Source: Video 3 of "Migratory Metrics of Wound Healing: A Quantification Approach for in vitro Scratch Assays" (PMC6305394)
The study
The authors combine the scratch assay with live imaging. They scrape a straight gap in a cell monolayer with a 200 µL pipette tip, film the gap, and measure each cell's displacement, velocity and number of nearest neighbours to describe how cells migrate.

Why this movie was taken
It is the serum-free condition for OVCAR3, a human high-grade serous ovarian cancer cell line; companion movies show two other lines, and the same lines with serum or TGFβ. The label "OVCAR3_SS" means OVCAR3 in the absence of serum. Mitomycin C (10 µg/mL) was added to block cell division. Single greyscale panel with no fluorescent marker mentioned for this movie; the protocol uses a 10X objective on a Leica SP5 at 37°C and 5% CO2. The clock runs from 0 to about 16 h; the protocol's imaging interval is 30 min. Scale bar 500 µm.

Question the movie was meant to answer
How do OVCAR3 cells at and near the scratch behave over time without serum, and does the gap change?

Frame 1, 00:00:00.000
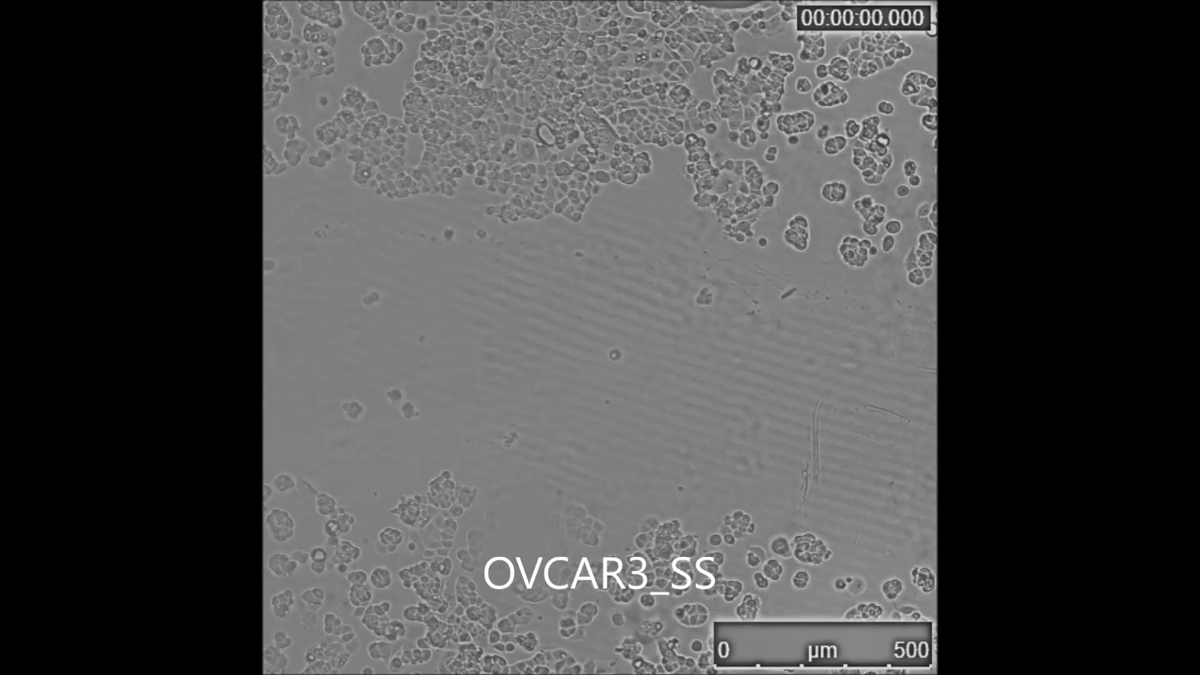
OVCAR3 is an epithelial ovarian cancer line whose cells hold together through cell-cell junctions and grip the dish through integrin-based adhesions. In epithelial sheets generally, a scratch removes neighbours from one side of the edge cells. These cells can then push actin-driven lamellipodia into the space and pull the cells behind them through their junctions. Serum normally supports this with growth factors and with adhesion proteins such as fibronectin and vitronectin. Here serum is absent and mitomycin C blocks division, so any closure should come mainly from spreading and migration, driven by whatever signals the cells make themselves.

At time zero, the scratch has left a gap of roughly 600–700 µm, bare except for a few stray cells and small clumps. The cell layer is far from uniform. One bank holds a cohesive, cobblestone-like sheet of flattened polygonal cells, while its flank and the opposite bank are mostly islands, rounded clusters and single cells with bare substrate between them. Many clusters have bright, refractile rims, which suggests that their cells are thick and weakly spread, probably gripping each other more than the dish. No broad lamellipodia are evident at the margins, so the edge cells have not visibly begun to advance.

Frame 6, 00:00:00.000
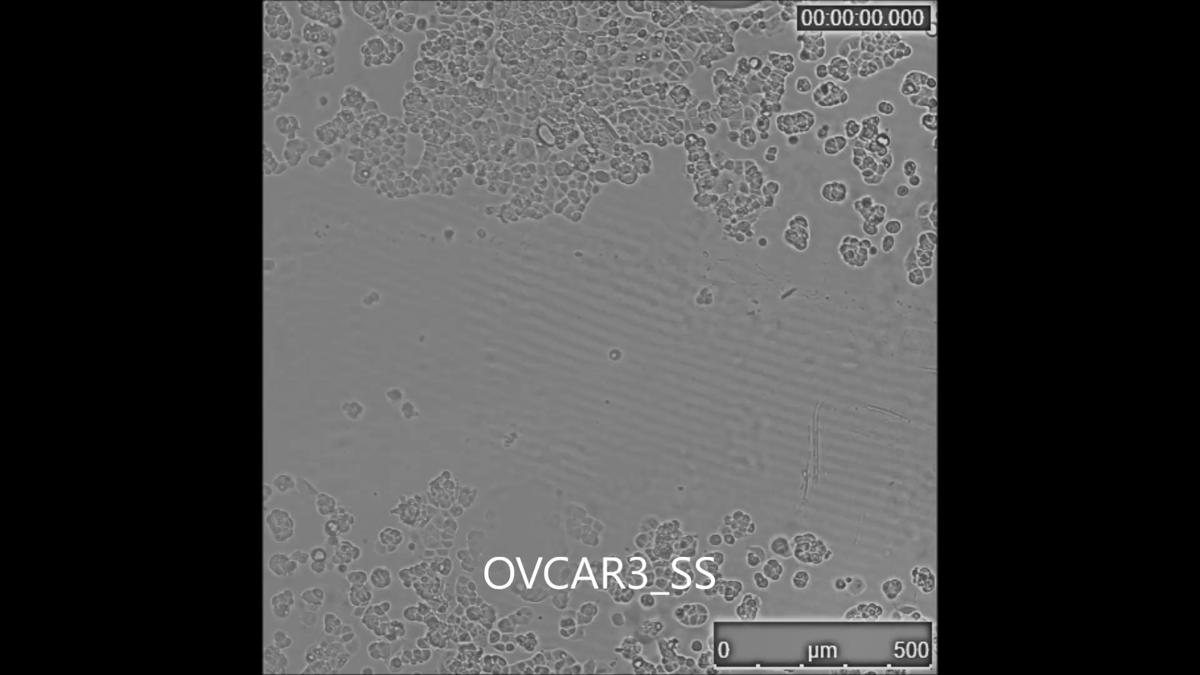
The OVCAR3 cells have not visibly changed, and no change is expected: the clock still reads zero, so this is the same moment of the experiment and no time has passed for cells to crawl, spread or detach. The edge cells of the cohesive sheet, the looser clusters beside it and the few stray cells in the gap all keep their shapes and positions. This stillness therefore says nothing yet about whether serum-free cells can migrate; it only confirms the starting state against which later movement can be judged.

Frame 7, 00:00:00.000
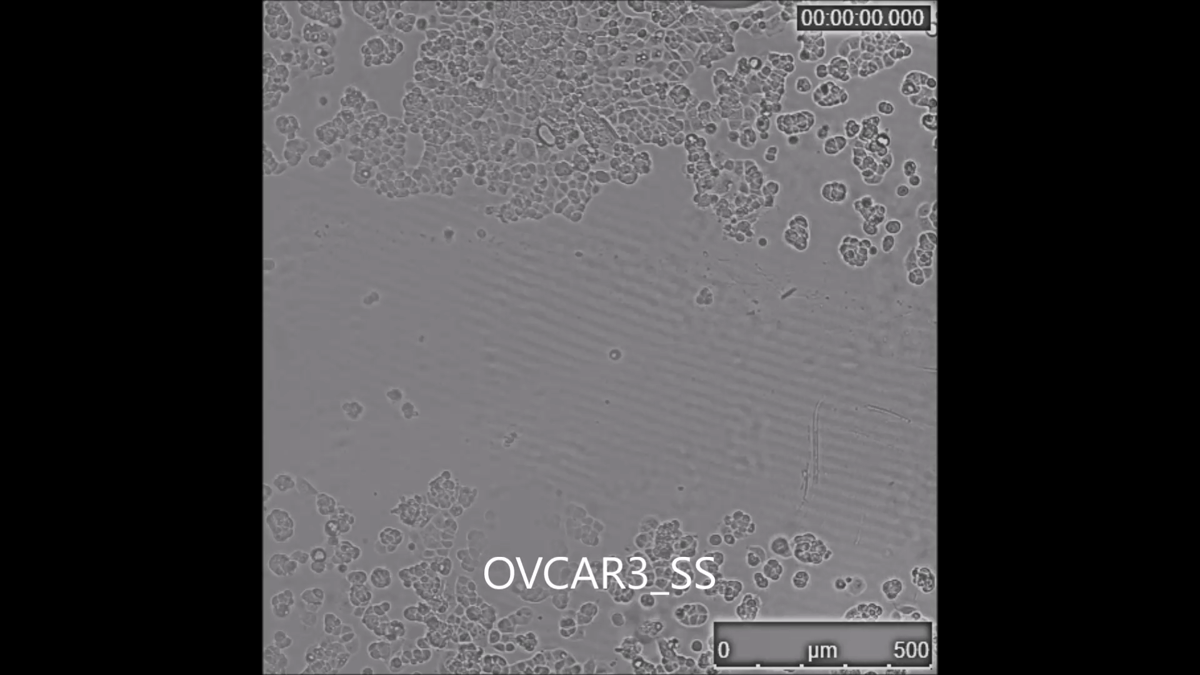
The OVCAR3 cells are still at their starting state: the clock has not left zero, so no experimental time has passed, and the sheet edge, the clusters on the opposite bank and the stray cells in the gap all keep their outlines and positions. The slight overall shift in tone is an imaging change, not a cell response.

The stray cells and small clumps left in the gap are rounded, with no visible flattened skirt of lamellipodium around them. They are probably weakly attached remnants of the scrape or cells that resettled afterwards, though a still image cannot show whether they are alive or firmly anchored. Because they have few or no neighbours, they will be a useful comparison with the sheet: if they spread or crawl later, serum-free cells can move without being pulled along by a cohesive front.

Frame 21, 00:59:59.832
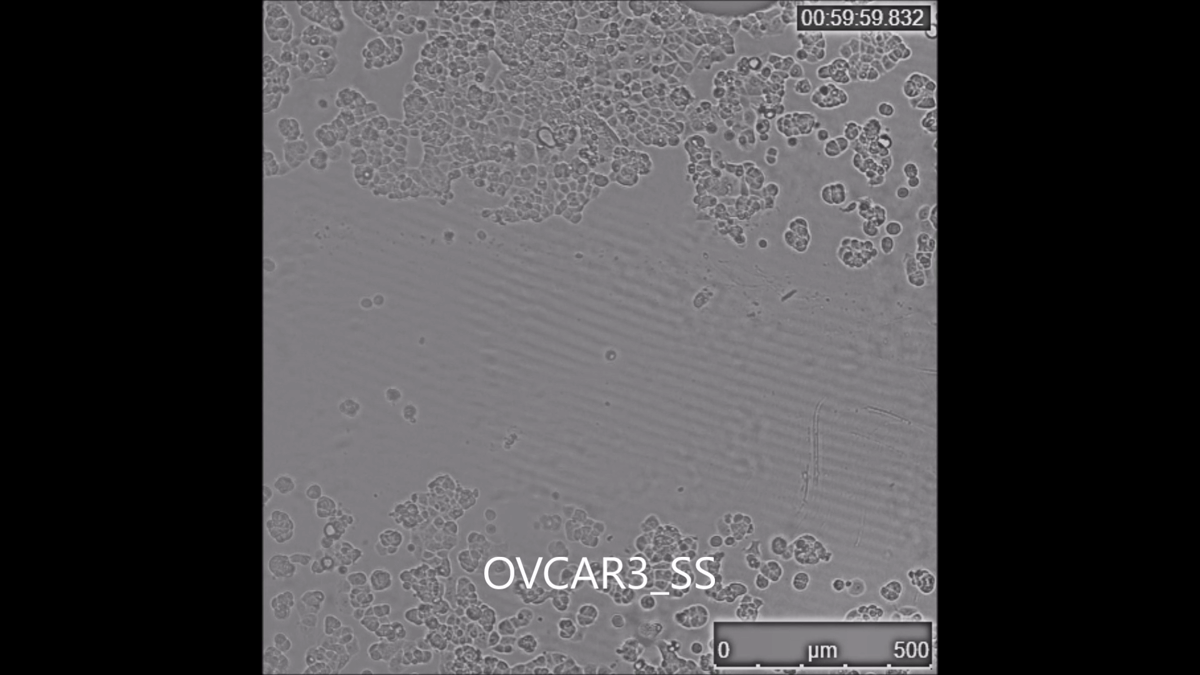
Over the first hour, the OVCAR3 cells rearrange locally rather than closing the gap: cells shift against their neighbours and extend short protrusions, but neither bank advances measurably as a front. In the gap, the small compact clump has stretched into an oblong and two touching stray cells have moved slightly apart, while the scratch marks on the dish stay put, so this is not stage drift. Most of that change came in the first half hour. It could reflect active contractility and adhesion turnover, or loosely held cells rolling, so it does not yet show crawling.

Clearer motility comes from an island flanking the sheet, where a cell pushes a pointed extension sideways onto bare substrate and keeps it out. Such protrusion is usually driven by actin assembly, so serum-free cells probably retain some motile machinery. Most other clusters keep their rounded, refractile outlines, consistent with cell–cell cohesion still outweighing spreading.

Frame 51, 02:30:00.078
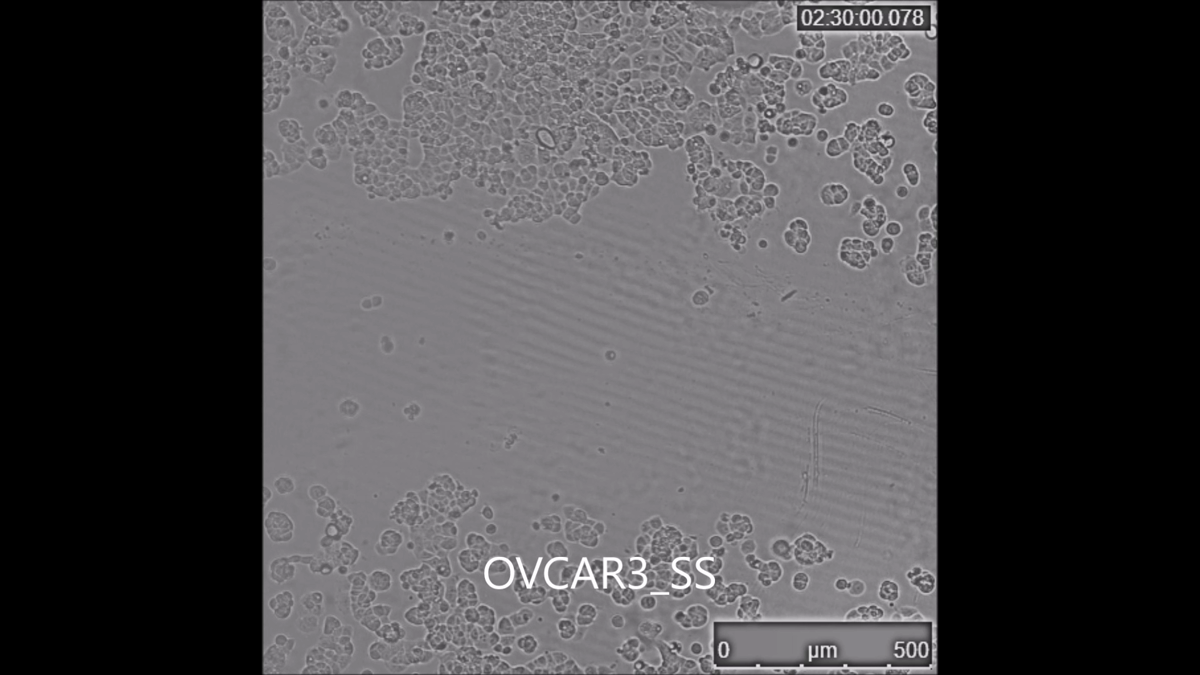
Without serum, the OVCAR3 cells rearrange as individuals and within clusters rather than as a front: neither bank has measurably advanced. The clearest mover is a stray cell that left a nearby cell and travelled roughly 120 µm across the middle of the gap toward the sheet's bank, more than half of it in one half hour, and now looks slightly elongated. Its former neighbour barely moved, which argues against stage drift or bulk flow. Its peak speed, about 130 µm/h with no visible lamellipodium, is far above that of cells held in the sheet, which mostly shift only a few micrometres per hour, so a weakly attached cell rolling or drifting is at least as likely as crawling.

The oblong clump rounded up again, with a small fragment now lying beside it, so its earlier stretching was not the start of lasting spreading.

Between the cohesive sheet and its flanking island, some cells have become flatter and more angular, consistent with local gains in grip on the dish. Most isolated clusters stay compact and refractile. Cells attached to neighbours can therefore change grip, but probably lack the adhesion or shared directional cue needed to pull a sheet forward.

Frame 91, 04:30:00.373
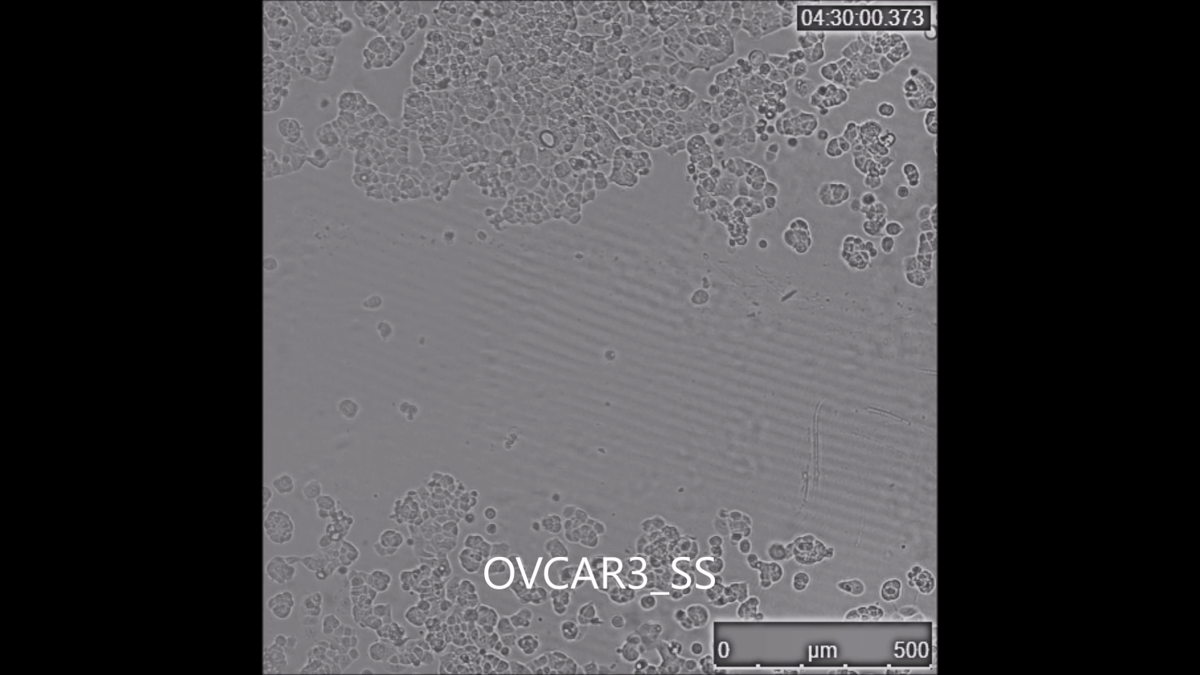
Without serum, the OVCAR3 cells use their motility to tighten contacts with neighbours, and neither bank measurably advances into the gap. At the gap-facing tip of the island flanking the sheet, loosely arranged cells draw into a compact finger within the first half hour and stay that way. On the same bank, farther from the sheet, two neighbouring clusters join into one block with clearer cell borders. Both changes fit contractility pulling cells together while cell–cell junctions hold them, probably cadherin-based, although no junction marker is imaged. Inside the sheet, cells around a small bare hole close in on it, so it is now clearly narrower than at the start; bare dish can be covered where neighbours surround it.

Some cells spread locally. Beyond the opposite bank's edge, two small touching cells become what looks like one pointed, elongated body, perhaps because one cell overlaps the other.

In the gap, the stray cell that had already travelled toward the sheet's bank continues about 30 µm the same way by 03:00, then stops. It has covered about 150 µm in two hours, all in one direction, before stalling in the open, short of the sheet. That could be a crawling cell losing traction, or a loosely held cell that finally stuck.

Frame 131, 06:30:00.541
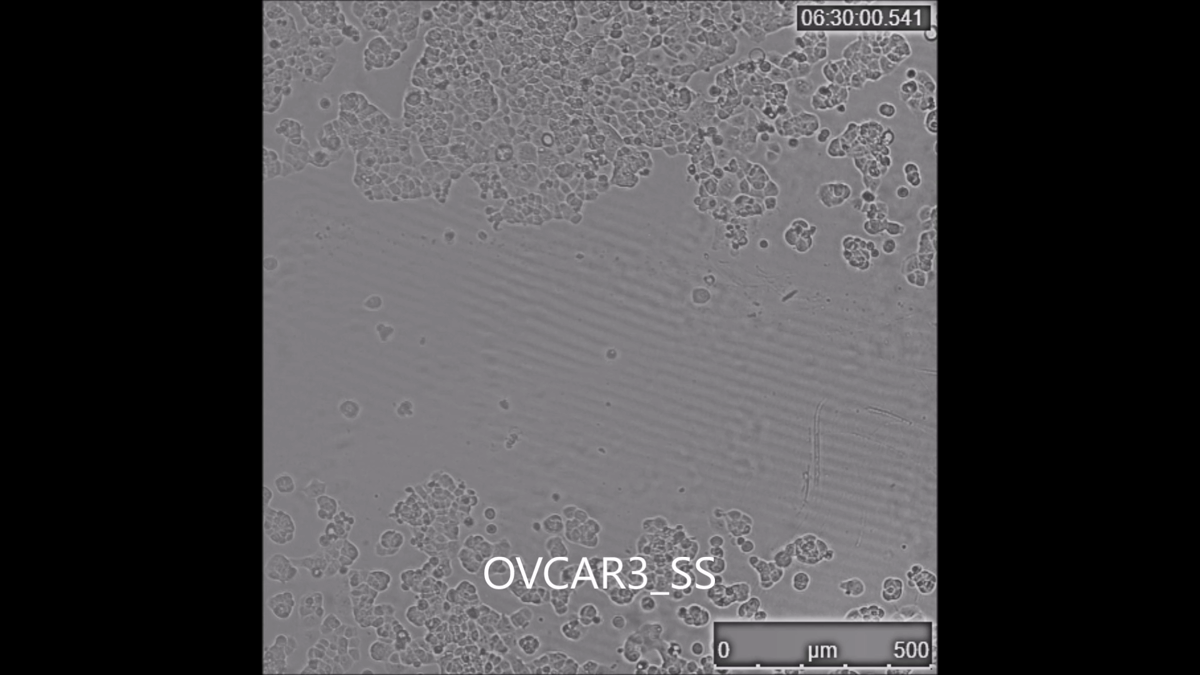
Without serum, the OVCAR3 cells keep remodelling their contacts and grip locally, but neither bank measurably advances into the gap. The compact finger at the gap-facing tip of the flanking island loosens: it broadens by 05:30, and by 06:30 its cells sit apart, beside a faint flat fringe that may be a thin lamellipodium. The tightening described earlier was therefore temporary, suggesting that contraction, cohesion and spreading trade off without steady forward traction.

Other shape changes also come and go. The pointed body beyond the opposite bank's edge shortens into a compact, lobed form, while a cell at that bank's gap-facing margin becomes angular and flatter. In the gap, the once oblong clump turns into one smooth, angular, less lobed body by 06:00, as though its cells had merged their outlines and gripped the dish, yet it shifts by only a few micrometres. The stray cell that had crossed the gap becomes three-lobed and also stays put. Shape change and apparent grip do not by themselves produce migration.

A small body appears in the gap by 05:30 and then stays nearly still. It probably settled from the medium, since no cell is seen crawling there, though its origin is unresolved.

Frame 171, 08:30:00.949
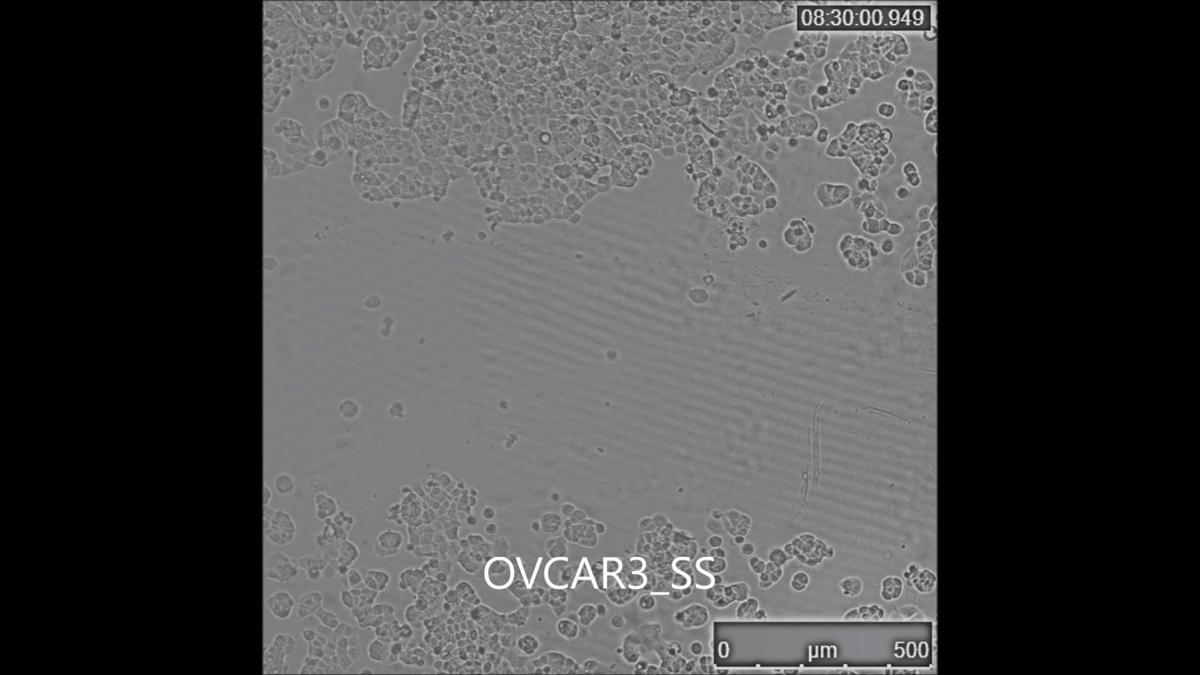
Without serum, OVCAR3 cells close over bare dish inside the sheet while neither bank measurably advances. A hole about 45 by 80 µm at the start has been narrowing for hours and is now a slit, its rim cells drawn together. Contraction of the rim, spreading of the cells around it, or both would do this. It contrasts with the still gap-facing margin, where cells have free space on one side.

Some clusters also compact. Beside the flanking island, a cluster draws in a trailing tail of cells, mainly within the first hour, and a neighbouring rosette fills its clefts to become rounder. On the opposite bank, a cluster with a side arm pulls into a smoother mass. Actomyosin contraction acting through cell–cell junctions would explain this rounding, though neither is labelled.

Weak grip remains reversible. In the gap, the three-lobed stray cell becomes a narrow, two-lobed body by 08:00 without travelling far, while a small clump shifts about 20 µm. The angular cell at the opposite bank's margin loses its bright rim by 07:00, leaving a granular centre with a faint veil around it. It has either flattened extremely thinly or died and left a ghost; either way it does not move into the gap.

Where the sheet meets its flanking island, a dark body lengthens into a thin streak by 08:00, then pivots. It may be a stretched cell or debris moved by neighbours.

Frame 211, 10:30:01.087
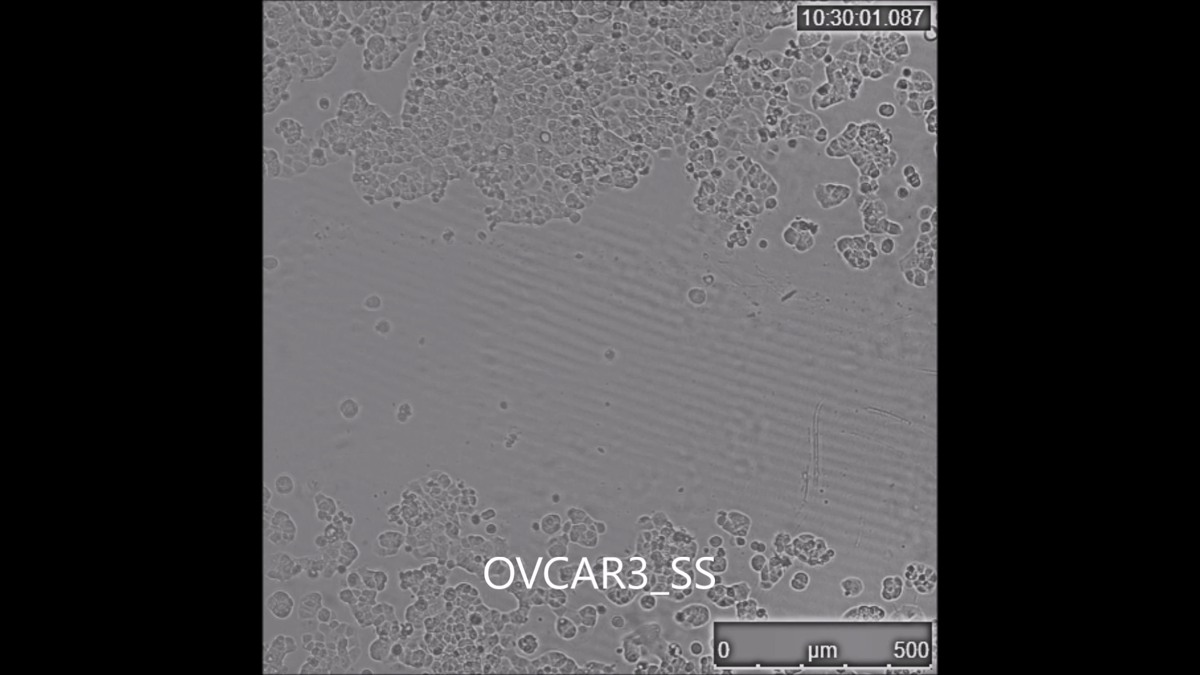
Without serum, OVCAR3 cells finish sealing the hole inside the sheet, by about 09:00, and by 10:30 cell borders run across it, yet neither bank advances. Enclosed cells can thus cover a small bare patch that their edge-facing neighbours never attempt on a larger scale.

On the opposite bank, a round cell had been bridging a small chain of cells and a larger cluster; from 10:00 it is displaced toward the gap, and the chain now meets the cluster directly through a dark cell. Nearby, a protruding cell is drawn into its group, giving it a smoother outline. This suggests that cohesion and contractility still prevail over traction on the dish.

The flanking rosette reverses its earlier rounding: by 09:30 it is lobed again, with a ragged cap of small dark bodies that persists. These could be rounded cells squeezed out of the cluster, blebs or dying cells; with no death marker, I cannot distinguish them. At the nearby island tip, the faint flat fringe is clearest at 09:00 and then fades, consistent with a lamellipodium that failed to anchor.

In the gap, the two-lobed stray cell becomes compact by 10:00, and a small clump shifts about 20 µm, so even unconfined cells show no sustained migration.

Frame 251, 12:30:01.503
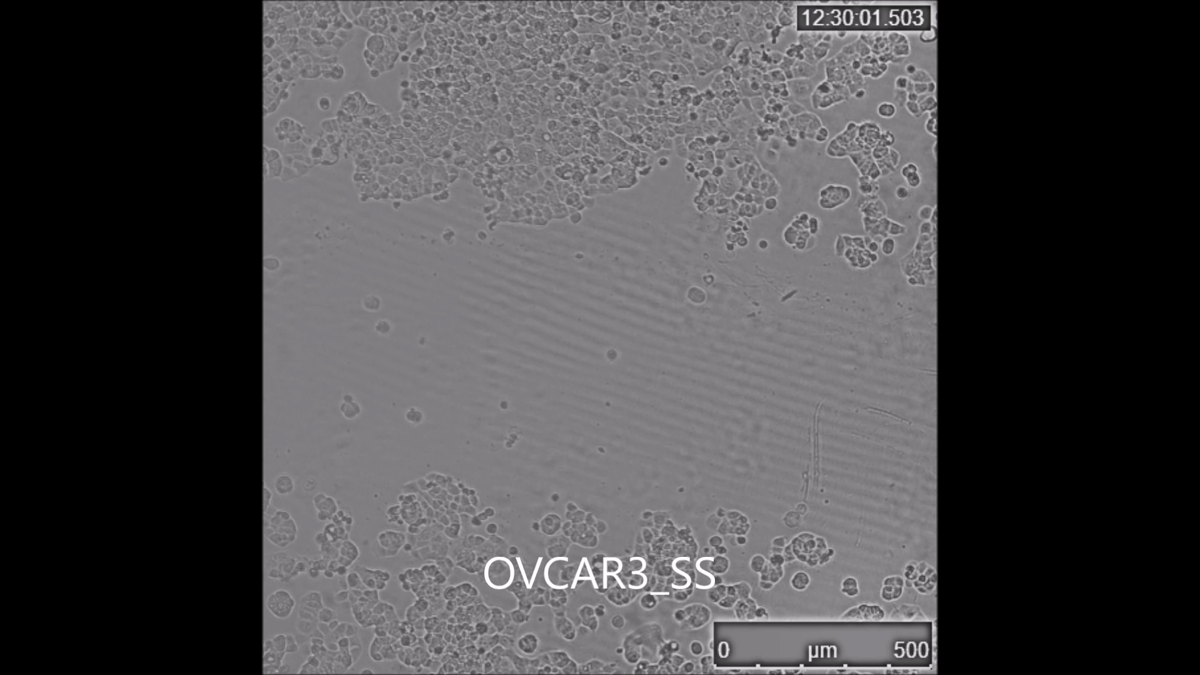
Without serum, OVCAR3 cells keep pulling inward and rearranging within their clusters, and neither bank measurably advances into the gap. Beside the flanking island, a small triangular group holds its corners until 11:30, then loses them within half an hour and is a compact oval by 12:00. Loss of adhesions at the corners, followed by cortical contraction, would explain so quick a change. In the adjacent rosette, the small dark bodies shift to one flank instead of detaching, so they still seem attached.

On the opposite bank, the round cell displaced earlier sits on the gap-facing side of the larger cluster at 11:00. By 11:30 it has gone from there and a pale round cell of similar size lies about 30 µm farther out on open dish, so it probably came off the cluster, although 30-min sampling cannot prove that they are the same cell; it then makes no clear advance. Its loss of contrast could mean flattening or failing health. Where the chain meets the cluster, a dark, spiky body at 11:00 becomes a dark round one by 12:00, perhaps a dying or sharply contracted cell, while the cluster itself rounds up.

In the gap, one clump moves about 20 µm, mainly between 11:30 and 12:00, and a nearby stray cell gains a small knob by 12:00, perhaps a bleb or an attached fragment. Contact with open substrate still does not trigger persistent migration.

